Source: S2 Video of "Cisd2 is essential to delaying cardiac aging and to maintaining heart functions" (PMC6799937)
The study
The authors compare hearts and isolated adult heart muscle cells (cardiomyocytes) from male wild-type mice, mice lacking Cisd2 (knockout) and mice carrying extra copies of the Cisd2 gene (transgenic). Cisd2 is a small iron-sulfur protein found in the endoplasmic reticulum and the outer mitochondrial membrane. They test what it does in heart structure, function, ageing and calcium handling.

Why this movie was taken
It is one of three matching recordings (wild type, knockout, transgenic) of calcium in single cardiomyocytes during spontaneous beating. This one is a representative primary cardiomyocyte from a 3-month-old Cisd2 knockout mouse. The cell is loaded with Fluo-4 AM, a calcium dye (green, brighter when calcium rises), and imaged by confocal microscopy. Single panel, one channel. The paper gives 100 measures per second for these recordings, but the real time between movie frames is not stated. No clock or scale bar is visible in the first and last frames.

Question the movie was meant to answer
Does the calcium signal change over time in a cardiomyocyte lacking Cisd2, and if so, how much, where in the cell and with what timing?

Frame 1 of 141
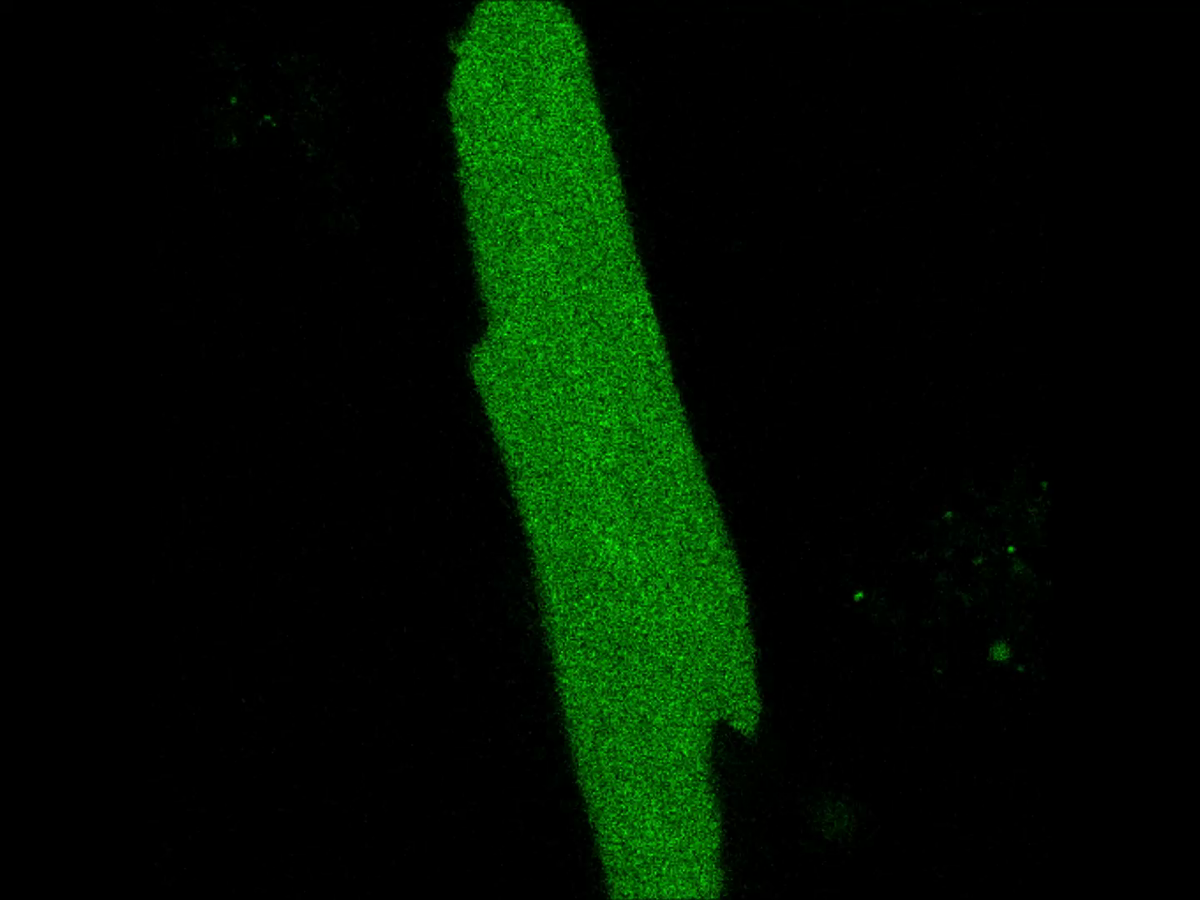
This adult ventricular-type heart muscle cell keeps the long rod shape of a living, relaxed myocyte, and its stepped shoulders are probably former intercalated discs, where it was joined to neighbours before isolation. In such cells, an action potential normally opens L-type calcium channels along the surface and T-tubules. The small influx opens ryanodine receptors on the sarcoplasmic reticulum, which release much more calcium almost simultaneously along the cell, and the myofilaments shorten. SERCA then pumps calcium back into the store and the sodium-calcium exchanger expels the rest, so the cell relaxes. Without Cisd2, a protein at the ER and outer mitochondrial membrane, store release, reuptake or mitochondrial calcium and ATP supply could suffer. The recording asks whether this shows as altered size, spread or timing of spontaneous calcium rises.

At present Fluo-4 reports a moderate, nearly even signal along and across the cell, with no wavefront and no spark that stands out from the pixel noise. Calcium is therefore not being released at one local site on a visible scale. The cell is probably resting between beats, but an even signal could also be part of a synchronous transient. Fluo-4 is not ratiometric, so one frame cannot give absolute calcium or show whether the resting level is abnormal.

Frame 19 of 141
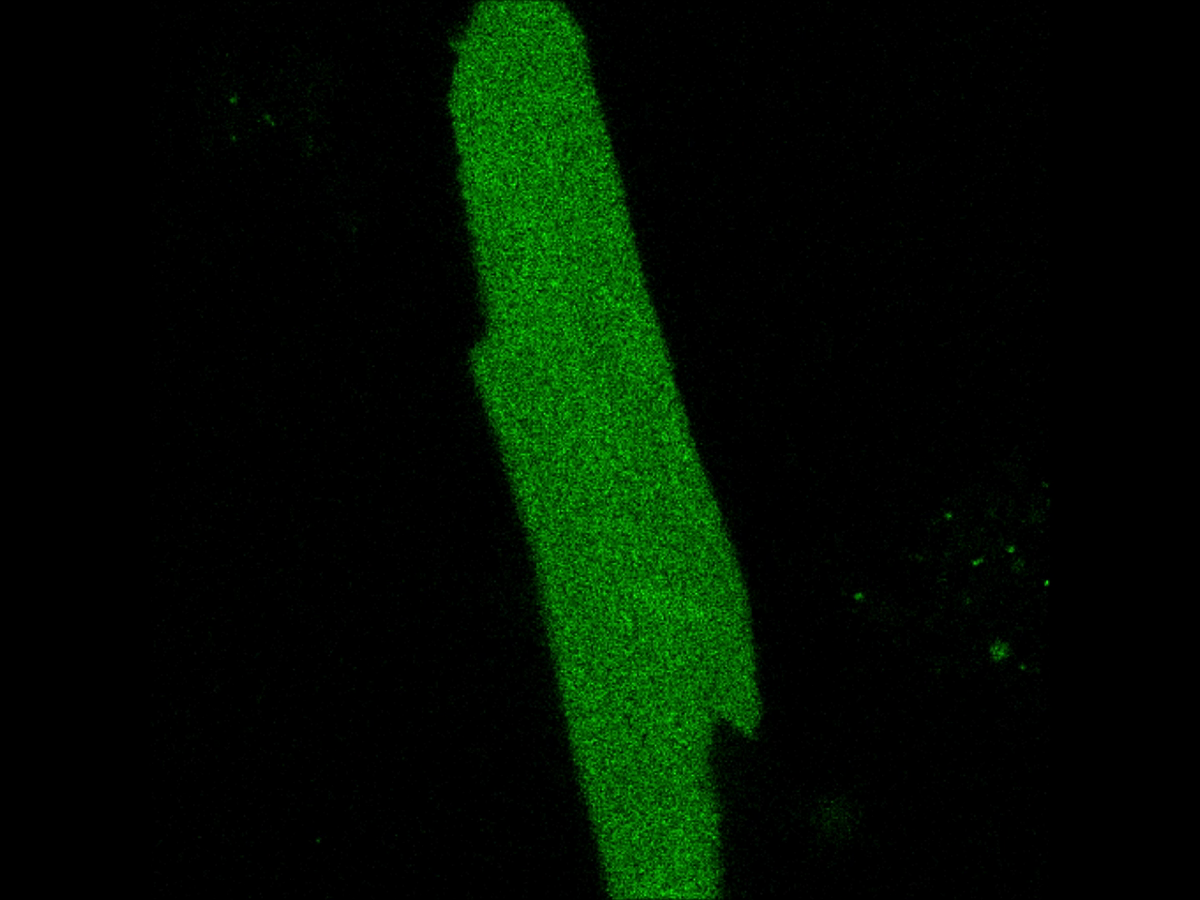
The knockout cell stays at rest over this interval, keeping calcium release and removal close to balance. Fluo-4 remains moderate and nearly even along the whole cell, drifting down by only about 5%, with no sustained rise or travelling front. The stepped shoulders keep their positions, so the myofilaments are not visibly shortening. This favours the resting reading of the first frame over a synchronous transient, which would normally decay and be accompanied by a twitch. Each scan is shown for three movie frames, so the interval holds only seven distinct views, of unknown real spacing.

A steady signal does not mean idle transport: in resting myocytes, SERCA and the sodium-calcium exchanger normally offset leak from the store and entry across the membrane. Small patches near the lateral edges also brighten midway, first on one side of the upper cell and then on both sides, by up to about a third above the resting level. Each is gone by the next scan. They are probably brief openings of clustered ryanodine receptors that failed to recruit their neighbours. Healthy myocytes also produce sparks, so this is not evidence of leak caused by losing Cisd2.

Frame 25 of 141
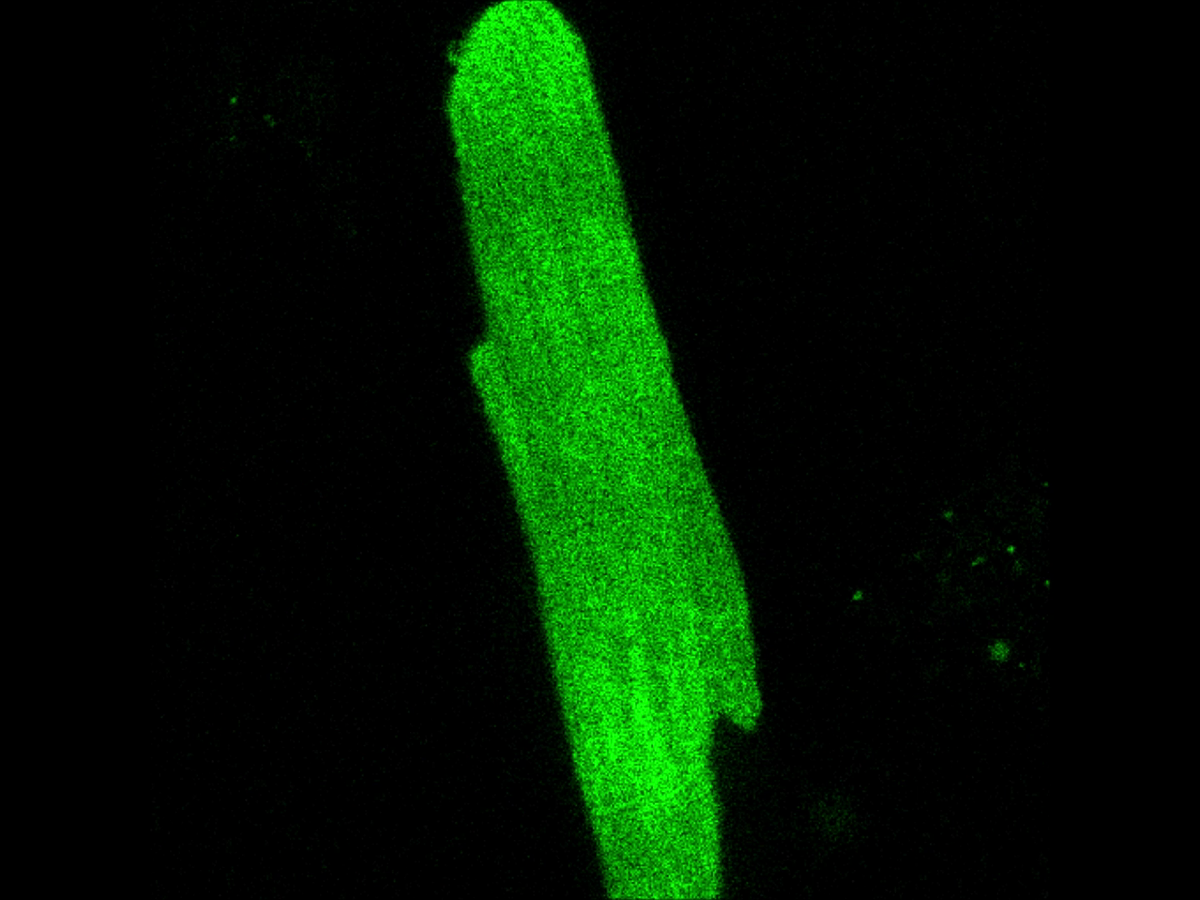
The knockout cell leaves rest and fires a cell-wide calcium release. Two local rises come first, one near the upper end and a larger one mid-cell, probably clusters of ryanodine receptors opening and recruiting neighbours. Fluo-4 then jumps about twofold across the full width of the lower cell. That straight boundary is probably the scan line being read when release began, not a wavefront. The rapid onset suggests an action potential opening stores together; calcium-driven sodium-calcium exchange could have triggered it, but voltage is not recorded.

The myofilaments respond: the lower shoulder, read shortly after the jump, has already shifted toward the cell centre, and it has largely returned one scan later.

Calcium does not simply fall after this. In the new scan the tip is bright and drawn in, as expected if it is read soon after the lower end. Fluo-4 then drops just below the tip but is higher again through mid-cell and climbs to about twice the resting level in the streaked lower cell. A single transient decaying while the scan moves down would keep fading, so some sites are probably releasing again before the first release has been cleared. Whether losing Cisd2 causes this needs the wild-type comparison.

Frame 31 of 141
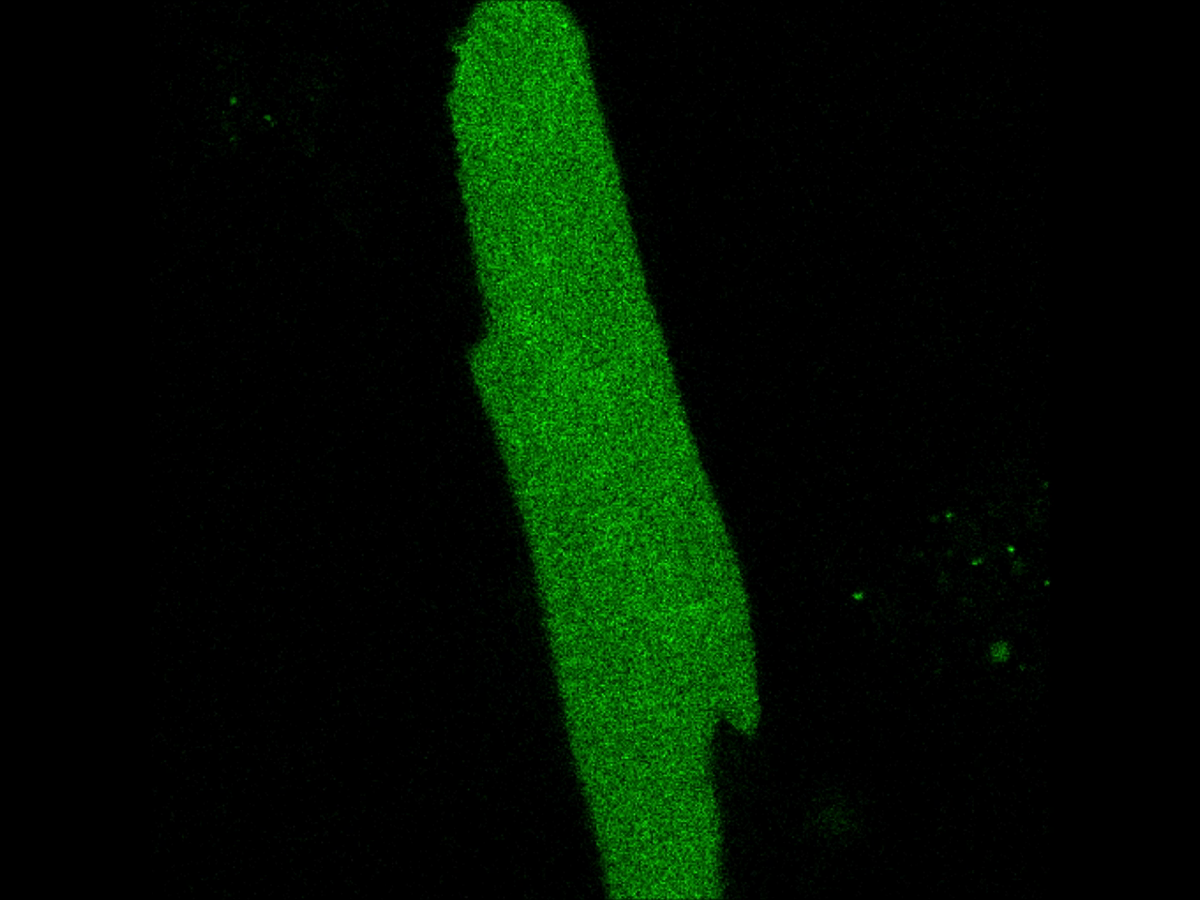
The knockout cell clears its calcium and relaxes, but not by one smooth, uniform decay. Release first shifts within the cell: Fluo-4 fades at the upper tip and in the streaks of the lower cell, while the previously dimmer stretch just below the tip brightens. This favours renewed release over simple leftover calcium, probably as a wave: calcium from one cluster opens ryanodine receptors in the next while earlier sites are refractory or emptied. Separate release sites could look the same at this sampling.

Fluo-4 then drops to a moderate, nearly even level, close to rest, as SERCA and the sodium-calcium exchanger presumably outpace release. The upper end extends beyond the field again, so the myofilaments have relengthened as calcium left troponin. The patchy state seems to hold before this drop, but the same image may be repeated there, so neither a plateau nor a decay rate is secure. A role for Cisd2 loss in this patchy release needs the matching wild-type cell.

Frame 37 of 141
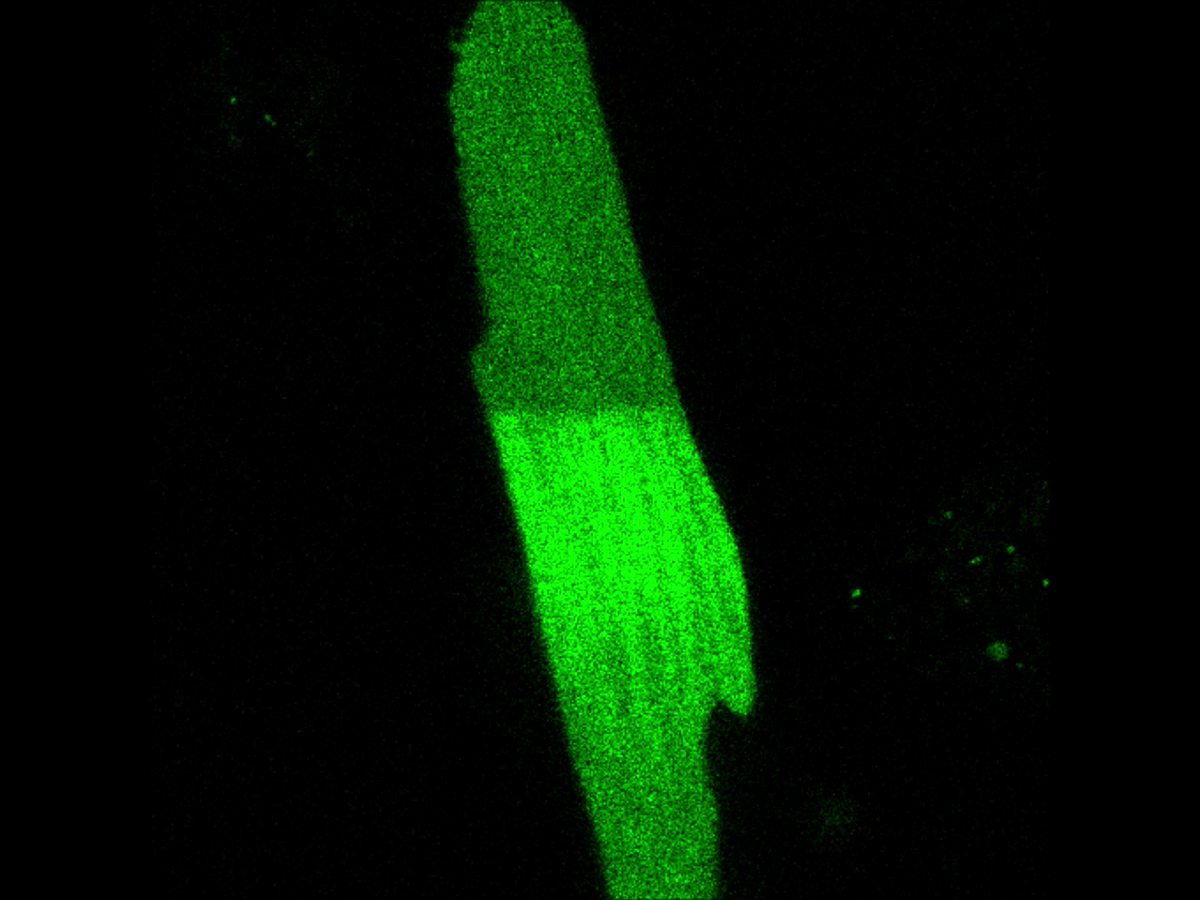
The knockout cell has completed its recovery and fires a second cell-wide calcium release. Before it, Fluo-4 stays moderate and nearly even, and the part of the upper cell recorded before release is slightly dimmer than before, so SERCA and the sodium-calcium exchanger probably kept lowering calcium after relaxation. No convincing local rise comes first this time, which fits an action potential opening ryanodine receptors together better than a spreading wave.

Fluo-4 again jumps at a straight edge that follows the scan direction rather than the tilted cell axis, supporting the scan-line reading. If so, the fading below that edge is mostly the transient decaying while the lower cell was read, though weaker release there could contribute. The lower shoulder moves toward the cell centre, so the myofilaments are shortening. Mouse transients normally decay over roughly a hundred milliseconds or more, so a full scan probably takes well over 10 ms. Near-saturated brightness hides the true peak; no Cisd2 effect can be isolated here.

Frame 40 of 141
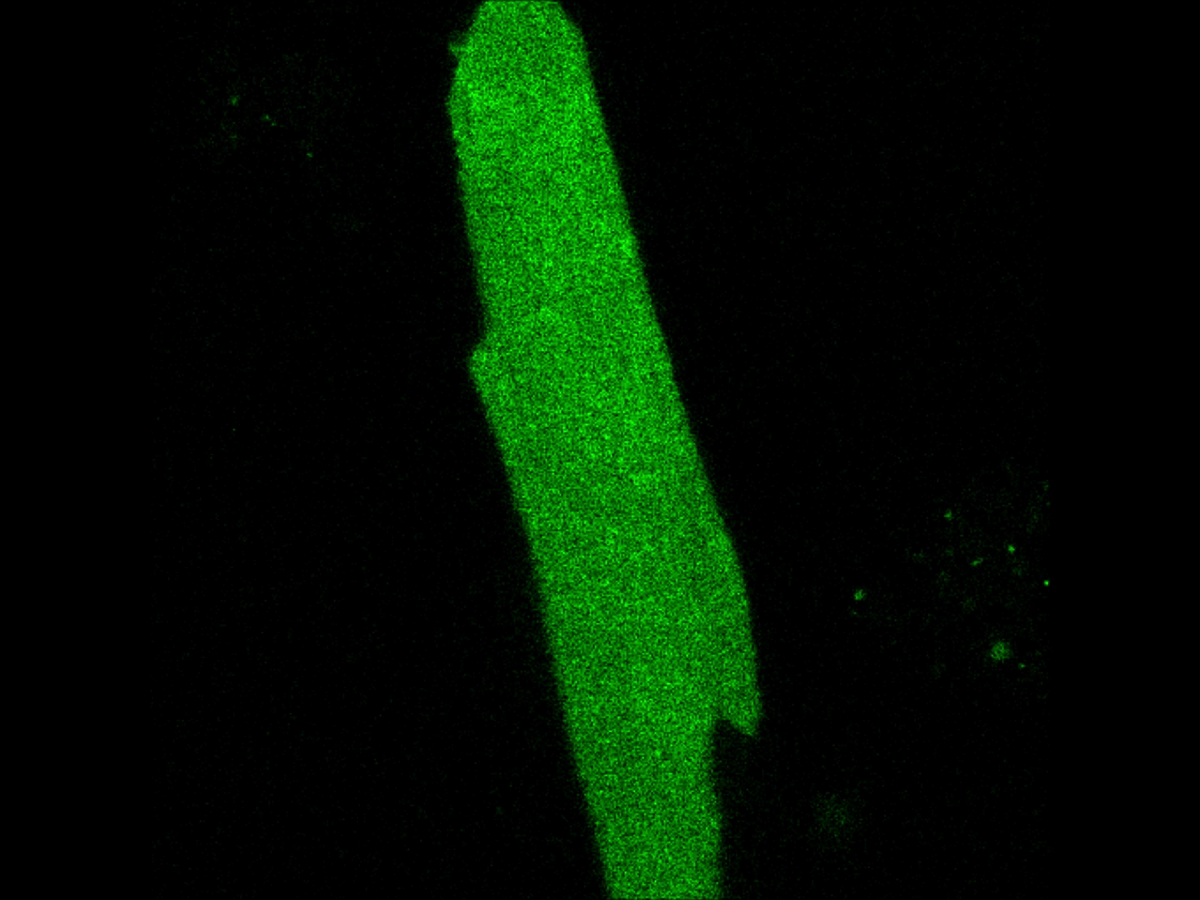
The knockout cell has cleared most of its second calcium release and relaxed. Fluo-4 has fallen steeply through the middle and lower cell and the bright streaks are gone, probably because SERCA refilled the store while the sodium-calcium exchanger expelled a smaller share, as in other mouse myocytes. The lower shoulder has moved back away from the cell centre, so the myofilaments have relengthened.

Recovery is not complete or perfectly smooth. If the scan runs downward, the tip is read soon after the lower end of the previous scan, and both sit only about 20% above rest. The upper cell just below the tip, read later, is nearly 40% above rest, before the signal declines almost to rest at the lower end. Either the upper cell clears calcium more slowly, or a weak renewed release occurred there.

No strong patchy release like that after the first beat is visible. During the previous scan, calcium fell to half its rise within roughly a sixth of a scan if release was uniform along the cell. The scan time is unknown, so this cannot be turned into a clearance rate, and slowed reuptake without Cisd2 remains untested.

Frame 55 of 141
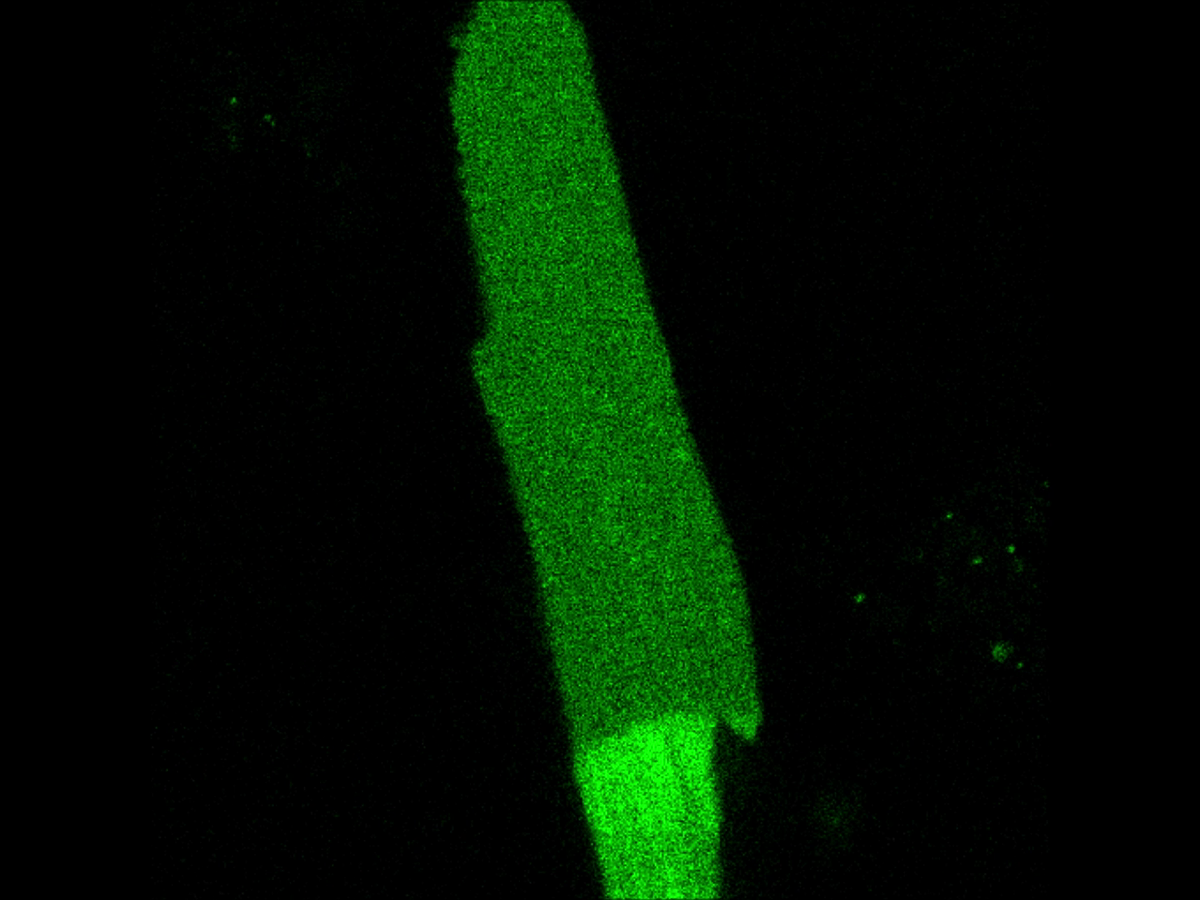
The knockout cell first finishes clearing the second release. Fluo-4 settles to an even, low level, probably as SERCA refills the store and the sodium-calcium exchanger removes the rest. Two local rises then appear, one mid-cell near a lateral edge and one beside the lower shoulder. Both vanish without spreading, so ryanodine receptor clusters probably opened there but failed to recruit enough neighbours.

Soon afterwards, a much stronger release fills only the lower end. Unlike the two straight scan-line edges, its boundary is curved and lies roughly across the tilted cell axis. This fits a calcium wave in which each cluster triggers the next, probably moving toward the upper cell from a starting point out of view, though one frame cannot show direction. The signal fades slightly behind the front, as expected if earlier sites are already declining. The lower shoulder has barely moved. A well-filled store or sensitised receptors could explain this; linking either to Cisd2 loss requires the wild-type cell.

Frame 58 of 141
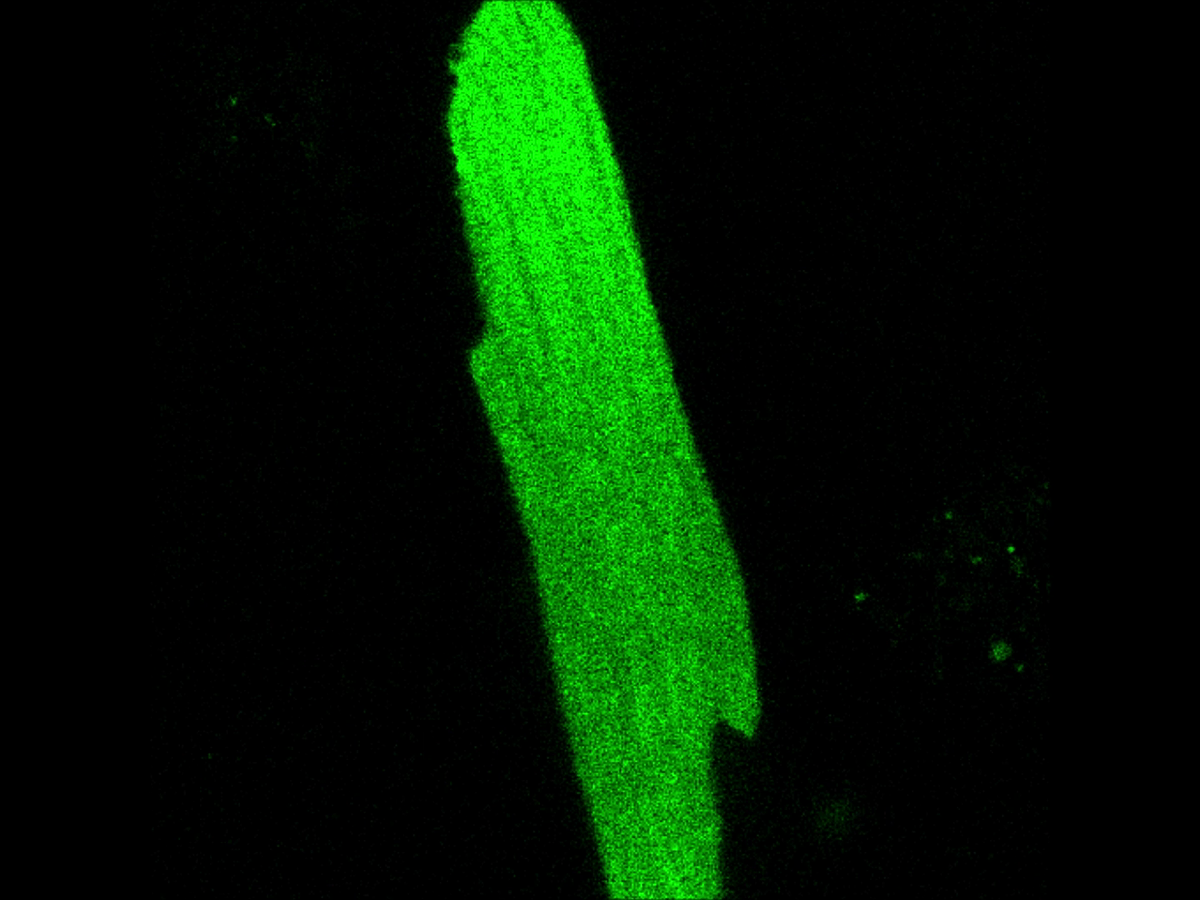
The knockout cell's release now involves the whole visible cell, and calcium is already falling where it began. Fluo-4 is near-saturated in the upper cell and grades down to a lower but still raised level at the lower end, whose bright front has gone. A wave travelling up the cell would leave this pattern, with lower sites further into recovery through SERCA and the sodium-calcium exchanger. However, if the scan runs downward, the tip was read only about a fifth of a scan after the lower front and was already bright. That favours rapid recruitment of the upper cell, perhaps by an action potential set off by inward current from calcium-driven sodium-calcium exchange, though a fast wave is not excluded. The downward gradient would then partly reflect the later-read lower cell having longer to clear.

The upper end is drawn toward the cell centre as the myofilaments shorten. The lower shoulder has barely moved, but it is read much later in the scan, and after earlier beats it had already relengthened by its next reading. Its stillness therefore does not show that contraction was confined to the upper cell.

The front did not pause beforehand, since the movie repeats the same scan, so neither wave speed nor a Cisd2 effect on clearance can be measured here.

